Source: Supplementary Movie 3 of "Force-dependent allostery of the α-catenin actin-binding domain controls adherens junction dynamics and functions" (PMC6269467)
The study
Α-catenin links the cadherin-catenin complex to actin filaments at adherens junctions. The authors alter parts of its actin-binding domain and test the mutants in vitro, in cultured epithelial cells and in Drosophila embryos.

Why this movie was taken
It compares cells near a scratch wound. R2/7 epithelial cells, which lack their own α-catenin, stably express GFP-tagged full-length αE-catenin (WT, top row) or the H1 mutant (bottom row, labelled H1*), in which four residues are changed (RAIM670-673GSGS) to unfold the first helix of the actin-binding domain. LifeAct-Ruby labels F-actin; not every cell carries it. Left: α-catenin-mGFP, inverted grey (dark = signal). Middle: LifeAct, inverted grey. Right: overlay, α-catenin green, actin red. Spinning-disk microscopy; monolayers were scratched 18 h before imaging. One frame every 30 s; the clock runs 00:00 to 01:00 (h:min). Scale bar 21 µm (the overlay bars are printed '21 pixels').

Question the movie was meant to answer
How do α-catenin-labelled junctions, actin and the cells at the wound front behave over time in WT and H1 cells?

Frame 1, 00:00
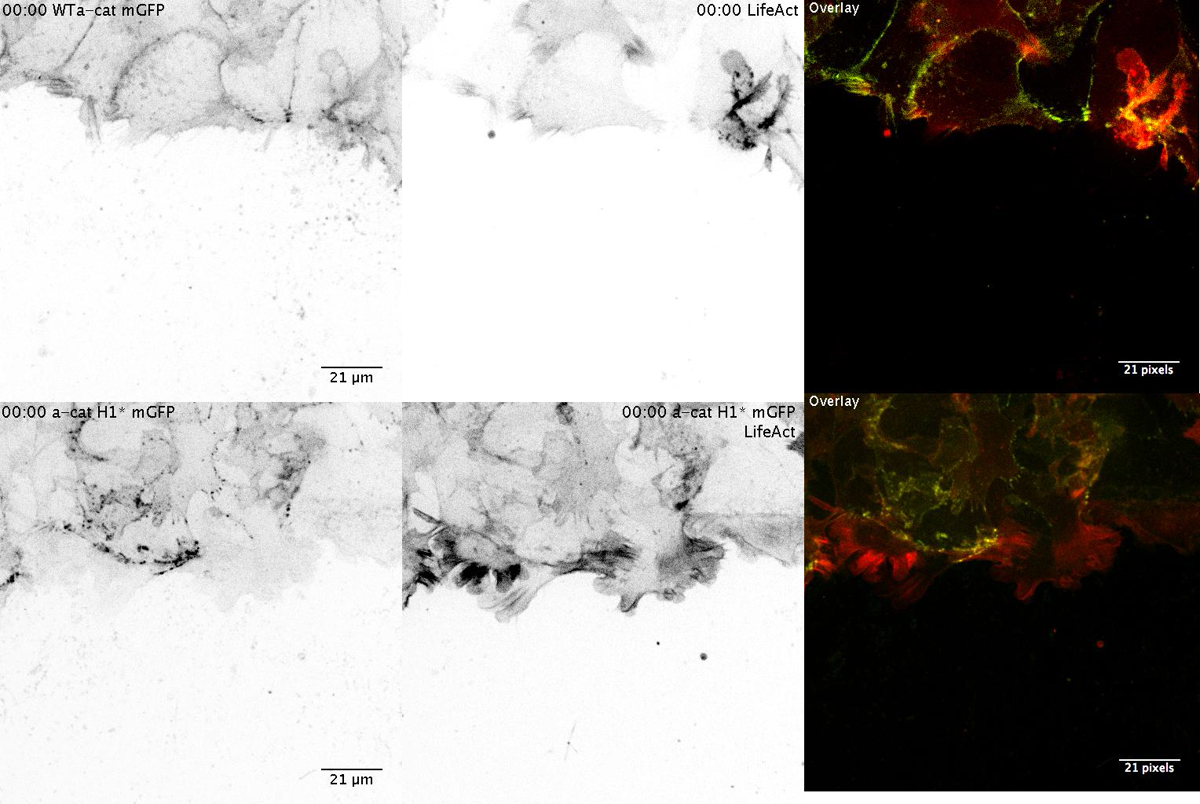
These are epithelial sheets 18 h after a scratch, with front cells facing open substrate while still attached to neighbours behind. Normally, α-catenin binds β-catenin on cadherin's tail and holds F-actin through its C-terminal actin-binding domain, so contacts can carry actomyosin tension yet remodel as cells crawl. Earlier work shows that tension strengthens this actin bond. Unfolding the domain's first helix, as the H1 mutation is designed to do, tests whether that helix tunes actin binding, and what altered binding does to junctions and migration.

At this first time point, wild-type α-catenin lines mostly thin contacts reaching the wound, with some short spikes and puncta, probably where actin bundles pull on junctions. The wild-type front is gently scalloped; one cell has intense, ruffle-like F-actin, but patchy LifeAct expression hides actin in its neighbours.

H1 α-catenin gathers in coarser clusters, including an arc just behind the front, where actin cables run nearby. Ahead of it, cells spread broad, lobed lamellipodia rich in F-actin but poor in α-catenin, as expected for protrusions without cell contacts. The H1 clusters could reflect stronger actin attachment, but local tension or expression level could also explain them, and one frame cannot show whether they persist.

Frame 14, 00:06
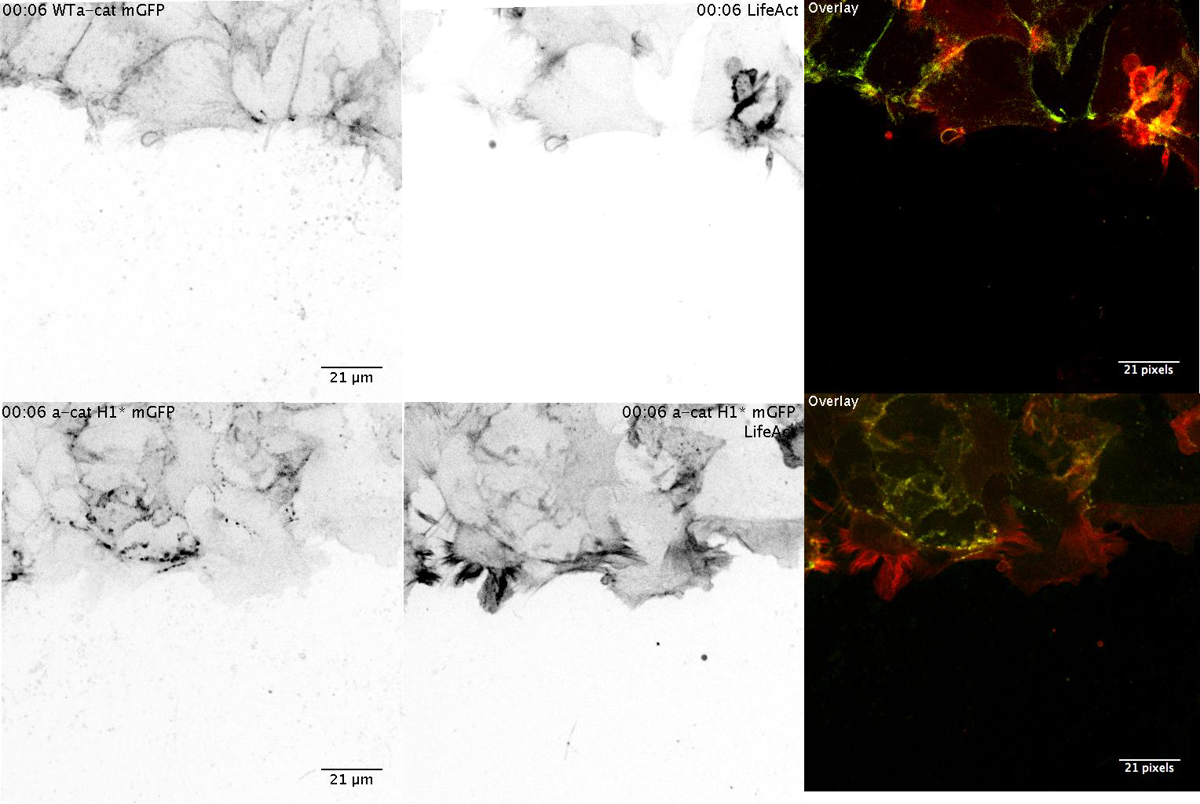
Over these six minutes, the H1 front cells rebuild their leading edge without a clear net advance. One cell's broad F-actin fan withdraws, leaving thin fibres still stuck to the substrate that then fade, while a dense lobe spreads beside it and persists. The neighbouring front cell pushes out a narrow lobe for a minute or two and then pulls it back, and a gap opens at its flank. This is probably Arp2/3-driven protrusion competing with retrograde flow and weak substrate adhesion.

Just behind, H1 α-catenin clusters shift but remain as a recognisable arc, and the actin cables near them persist too. The clusters therefore outlast the protrusions, which fits stable junction-actin anchorage but does not measure bond strength.

Wild-type contacts stay continuous while changing shape; one beside the narrow front cell swings inward toward the wound-edge contact. A wild-type cell also raises a small looped ruffle outlined by both markers, so α-catenin there may simply follow folded membrane.

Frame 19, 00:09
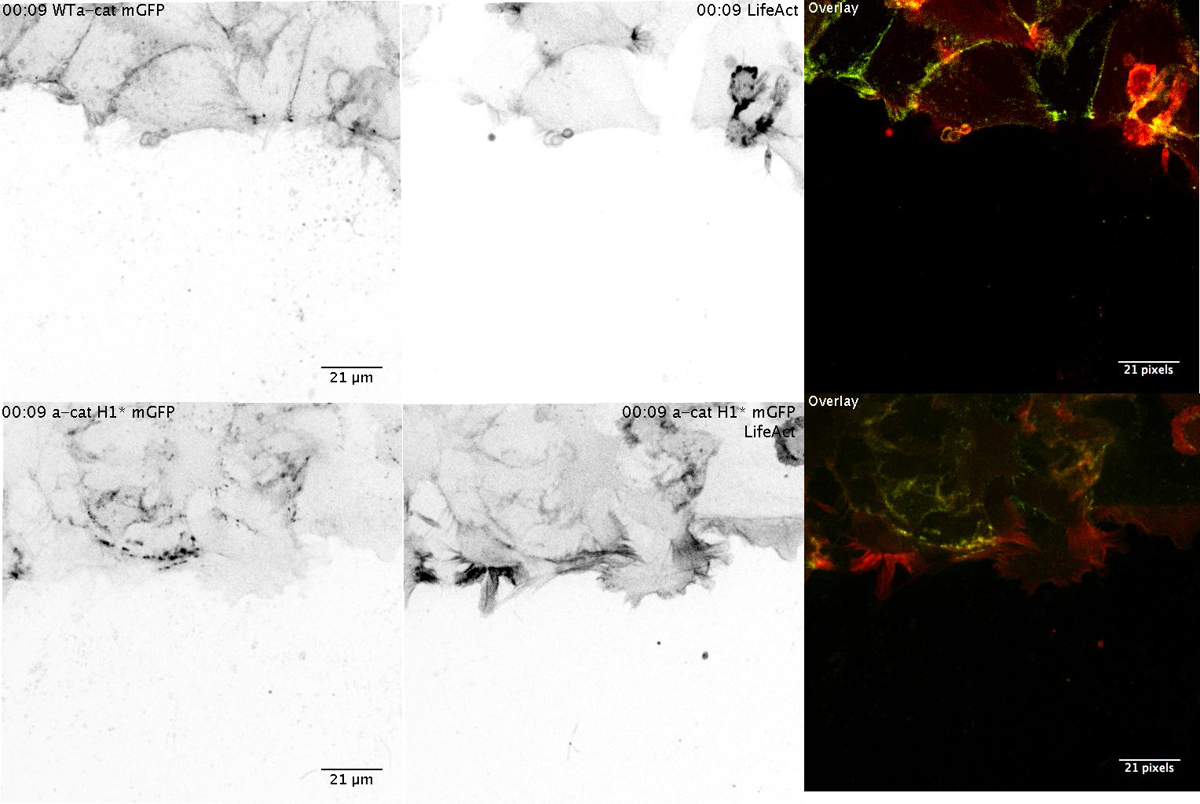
The H1 front cells keep exchanging one protrusion for another. The dense actin lobe that had outlasted its neighbour now collapses: it narrows from about 00:07, and by 00:09 much of its F-actin lies in a compact band across its base, with slender stalks still reaching onto the substrate. Retrograde flow and myosin contraction outpacing new assembly would produce this, the stalks probably marking places where adhesions still hold. The adjacent front cell keeps its broad lamellipodium, but its smooth margin becomes scalloped and spiky, so protrusion there is now patchy.

The H1 α-catenin arc behind keeps its punctate pattern and its accompanying actin cables, so its anchorage withstands this turnover at the front. Both H1 markers dim by about a fifth and blur together within a minute from 00:08, while the wild-type field stays steady; this is probably a focus shift, not loss of bound protein.

The wild-type front barely advances. Its small looped ruffle becomes a pair of loops, and the heavily ruffling cell rearranges its actin folds, while the contacts reaching the wound stay attached and one straightens slightly, consistent with tension along it.

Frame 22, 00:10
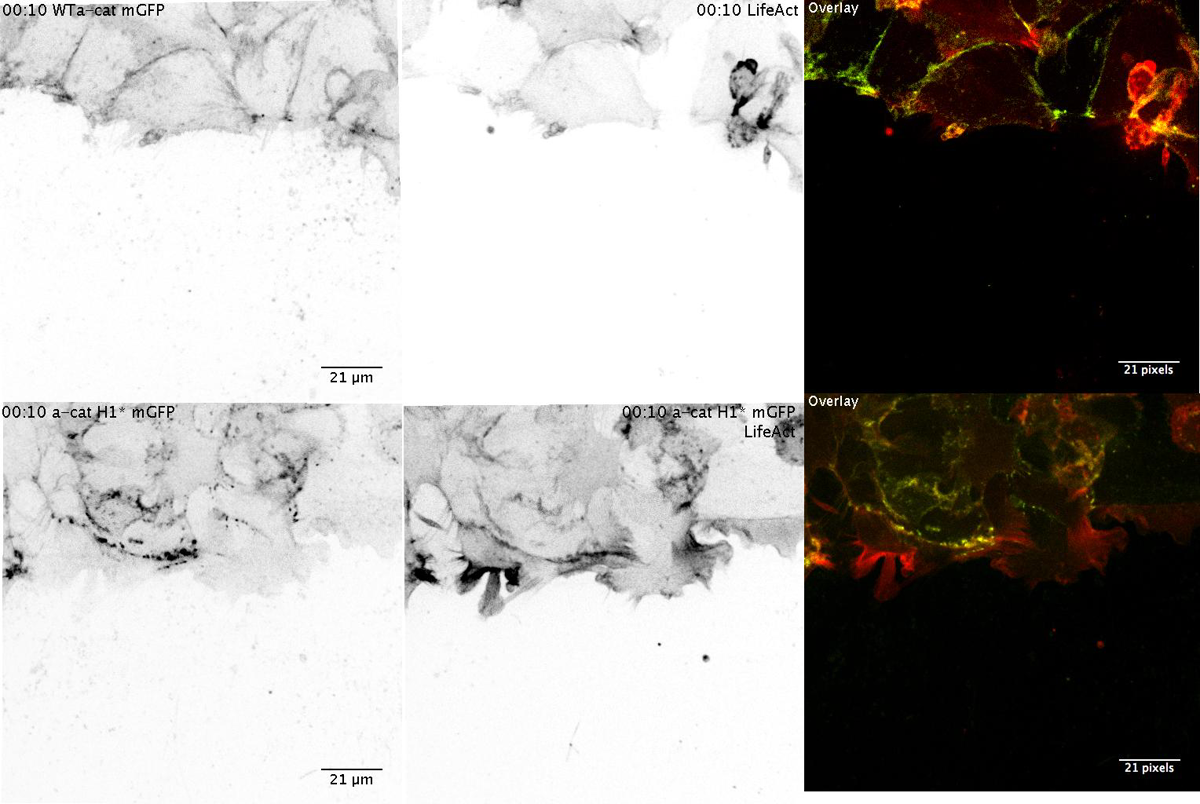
The H1 front cell is now rebuilding the protrusion it had just lost. The slender stalk left on the substrate widens into an F-actin-rich, paddle-shaped lobe, and a shorter lobe thickens beside it within about a minute. A surviving stalk may therefore act as a foothold where new actin assembly, probably Arp2/3-driven, can restart. The adjacent front cell keeps its lamellipodium with little net advance: its margin stays ragged, while the corner facing the gap rounds out into a smoother lobe.

The H1 α-catenin puncta hold their arc, with the actin cable still running alongside. Both H1 markers regain strength and sharpness together, as expected when focus returns, so this brightening should not be read as recruitment; the change in the lobes' shape is independent of it.

At the wild-type front, the paired loops fold down into one compact ruffle, and the ruffling cell's actin folds reshape again. Its contacts stay continuous and the edge barely moves.

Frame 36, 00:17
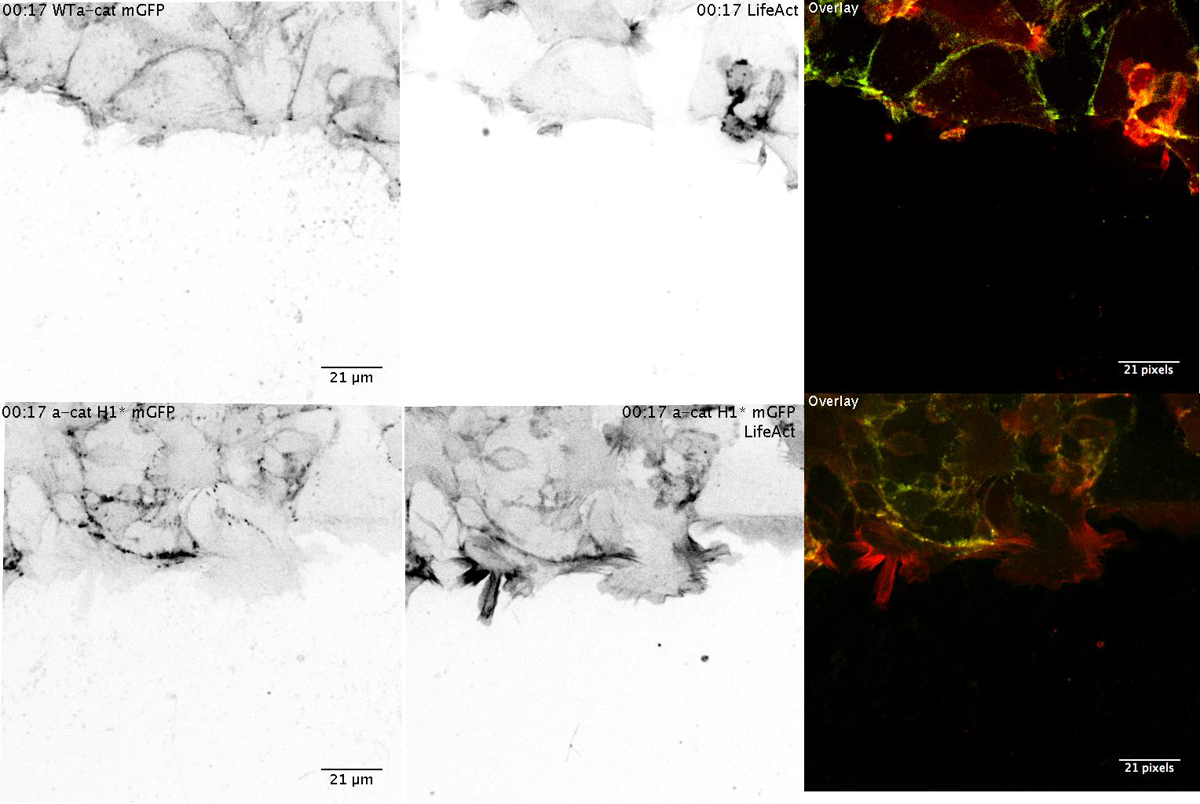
The H1 front cells keep trading protrusions, and their F-actin is becoming more bundled. The lobe regrown from the stalk extends again and by 00:17 is a long, narrow, streaked paddle. Its neighbour's smooth corner lobe breaks into spikes around 00:14 to 00:15 as the membrane between them withdraws, leaving dense fibres pointing outward. Those fibres are probably parallel bundles held by substrate adhesions while the branched network retracts. The rest of that cell's lamellipodium turns from ragged to more evenly rounded, with little net advance. Across the flanking gap, the next cell is losing ground: its thin F-actin sheet has drawn back about 5 µm since the start.

The H1 α-catenin arc stays beside its actin cable, but its separate puncta now form a more continuous line, densest toward the front cell. Clusters may be merging or being aligned by pulling along the cable; a focus change could add to this.

In the wild type, the contact beside the narrow front cell straightens, probably under tension, and the spiky F-actin focus where cells meet behind the front persists. The ruffling cell reshapes its folds, yet the edge barely moves.

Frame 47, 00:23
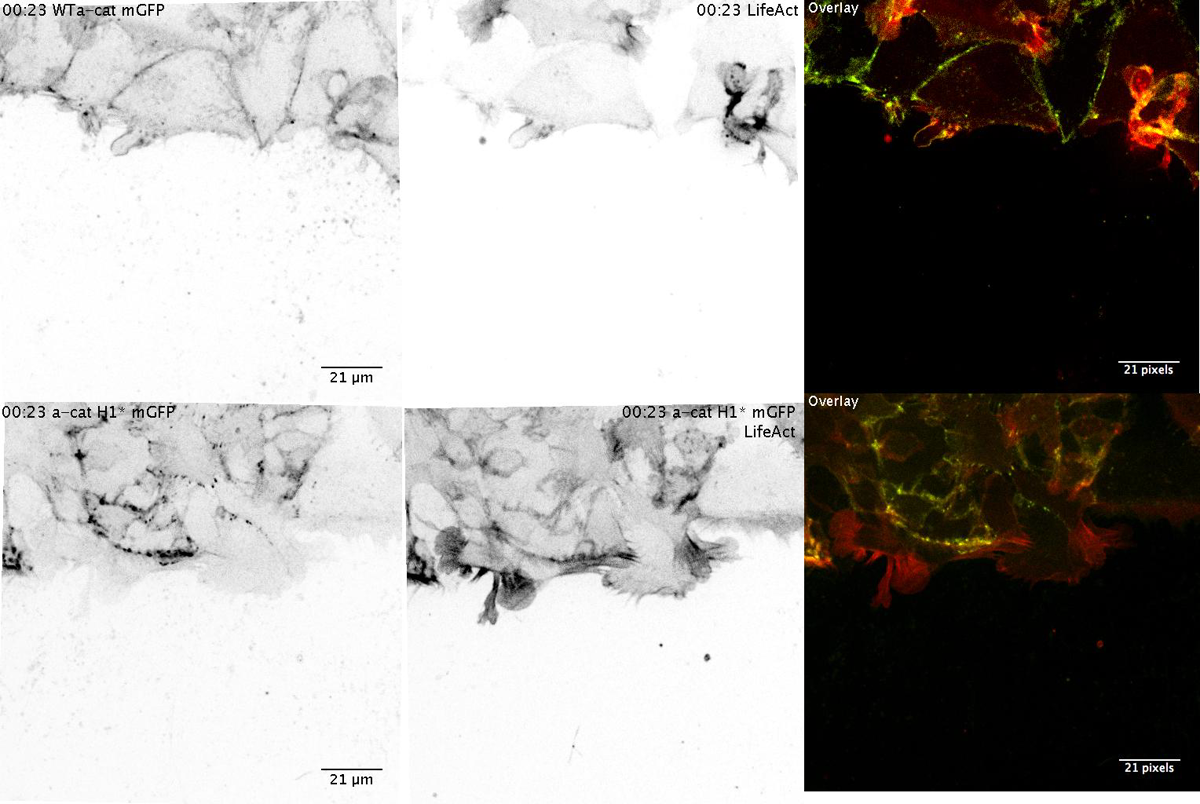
The narrow wild-type front cell probes the wound with a brief tongue. From about 00:19 it pushes a faint lamella some 5 µm past its free edge. By 00:22 the tongue tapers, and α-catenin lines extend from the ends of the two flanking contacts along its sides until they meet at its tip by 00:23. The bright foci marking those contact ends hold still, about 13 µm apart, so the existing junctions are not drawn together. Neighbours are probably making new contact along the tongue, though folded membrane could add to the signal; LifeAct is too faint there to show the actin. The small compact ruffle nearby extends into a looped finger outlined by both markers.

The H1 front cell first splits its actin into separate spikes, with a thin sheet spanning the gap beside the long stalk. By 00:23 that side fills with a rounded, F-actin-rich lobe and a second fan opens farther along; the lobe starts at the cell beside the stalk, so it supports the foothold idea only weakly. The stalk itself thins.

Behind, the H1 arc and its cable stay put, with distinct puncta again evident. More H1 puncta line up like comb teeth along the border behind the broad front cell.

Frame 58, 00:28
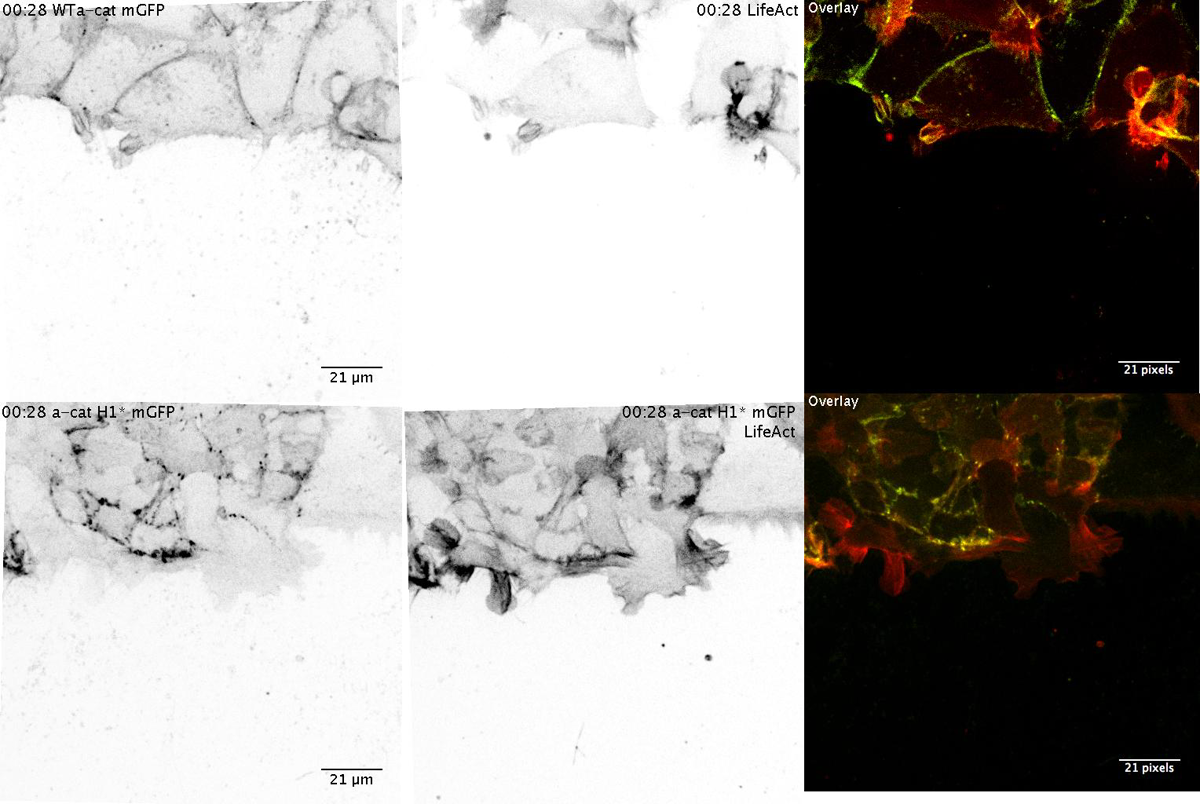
The narrow wild-type cell loses the tongue it had just made. By about 00:25 the tip frays and shortens, leaving thin fibres on the substrate, and the α-catenin lines along its flanks fade, so the cell again has a short free edge. The contact on the ruffling cell's side also remodels at its wound end: its dense α-catenin focus disperses from about 00:26 into smaller puncta, while the opposite focus stays dense. Both contacts remain continuous farther back, so a junction's tip can reorganise within minutes without the cells parting. The neighbouring looped finger folds, re-extends, then compacts.

The H1 stalk and its rounded lobe merge by about 00:25, then narrow into one dense paddle, probably as contraction and actin bundling outpace spreading. The broad front cell sweeps a curved fan into the flanking gap by 00:25 but pulls it back to a ragged edge, while its main margin pushes out a blunt lobe. Across the gap, the retreating lamella thins to a narrow rim trailing fine fibres.

Behind the broad cell, an F-actin-rich cap appears around 00:25 and enlarges. It carries little α-catenin, so it is probably a lamellipodium or ruffle spreading against neighbours. The H1 arc and its cable persist, still punctate, and two oblique α-catenin strands now run back from it.

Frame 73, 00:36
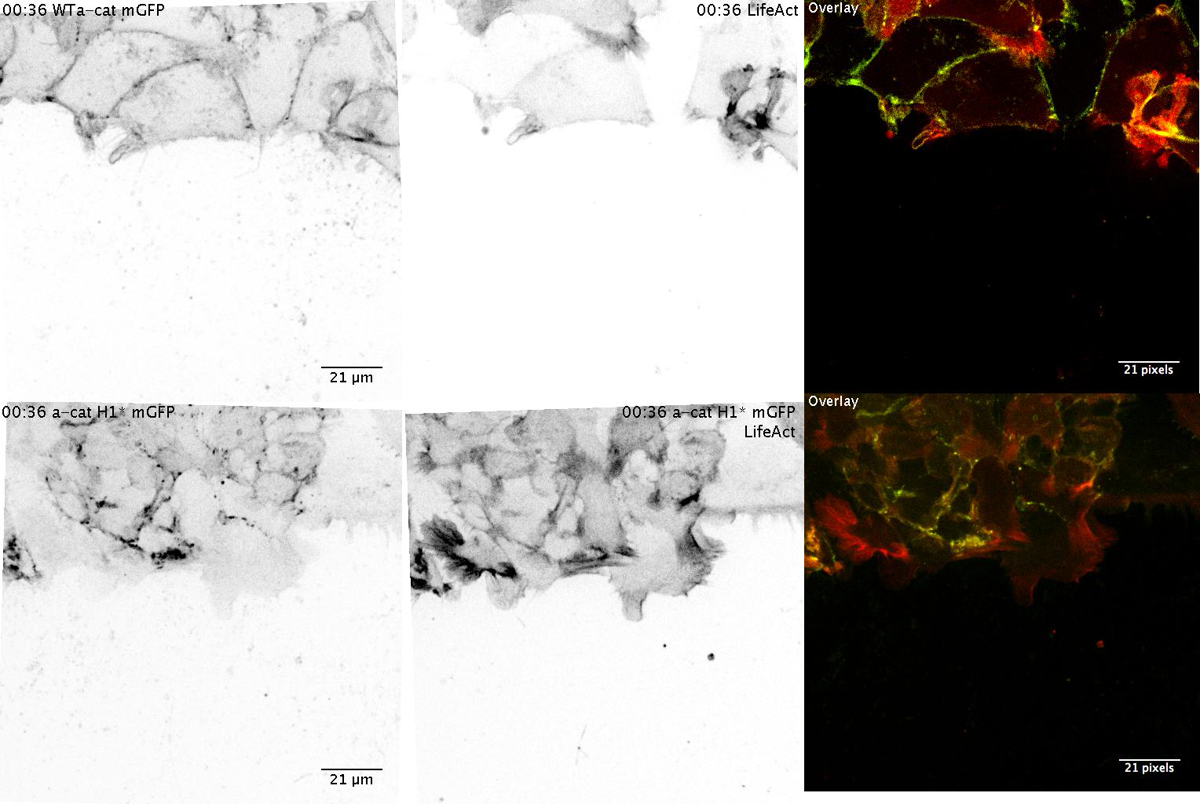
The H1 front again gives up one protrusion while building another. The dense paddle thins to a curved stalk by 00:32 and collapses by about 00:35, leaving a faint, actin-poor lobe at its site. Meanwhile a streaked F-actin fan grows behind it, with a dense band at its base; this may be a ruffle folding back or a lamella spreading over a LifeAct-poor neighbour. The broad front cell loses its spiky fan in the flanking gap, where its edge becomes a concave arc lined with actin bundles, as expected if contraction pulls between anchored points. From about 00:35 it pushes a narrow tongue into the wound. The cell across the gap ends its retreat about 13 µm behind its starting edge.

The H1 arc stays with its actin cable, but its densest puncta now occupy a shorter, more compact patch, perhaps drawn together by contraction.

Wild-type contacts stay thin and continuous, and the narrow cell keeps its short free edge. The looped ruffle lengthens into a slender finger and the ruffling cell's folds become upright columns, with little net advance.

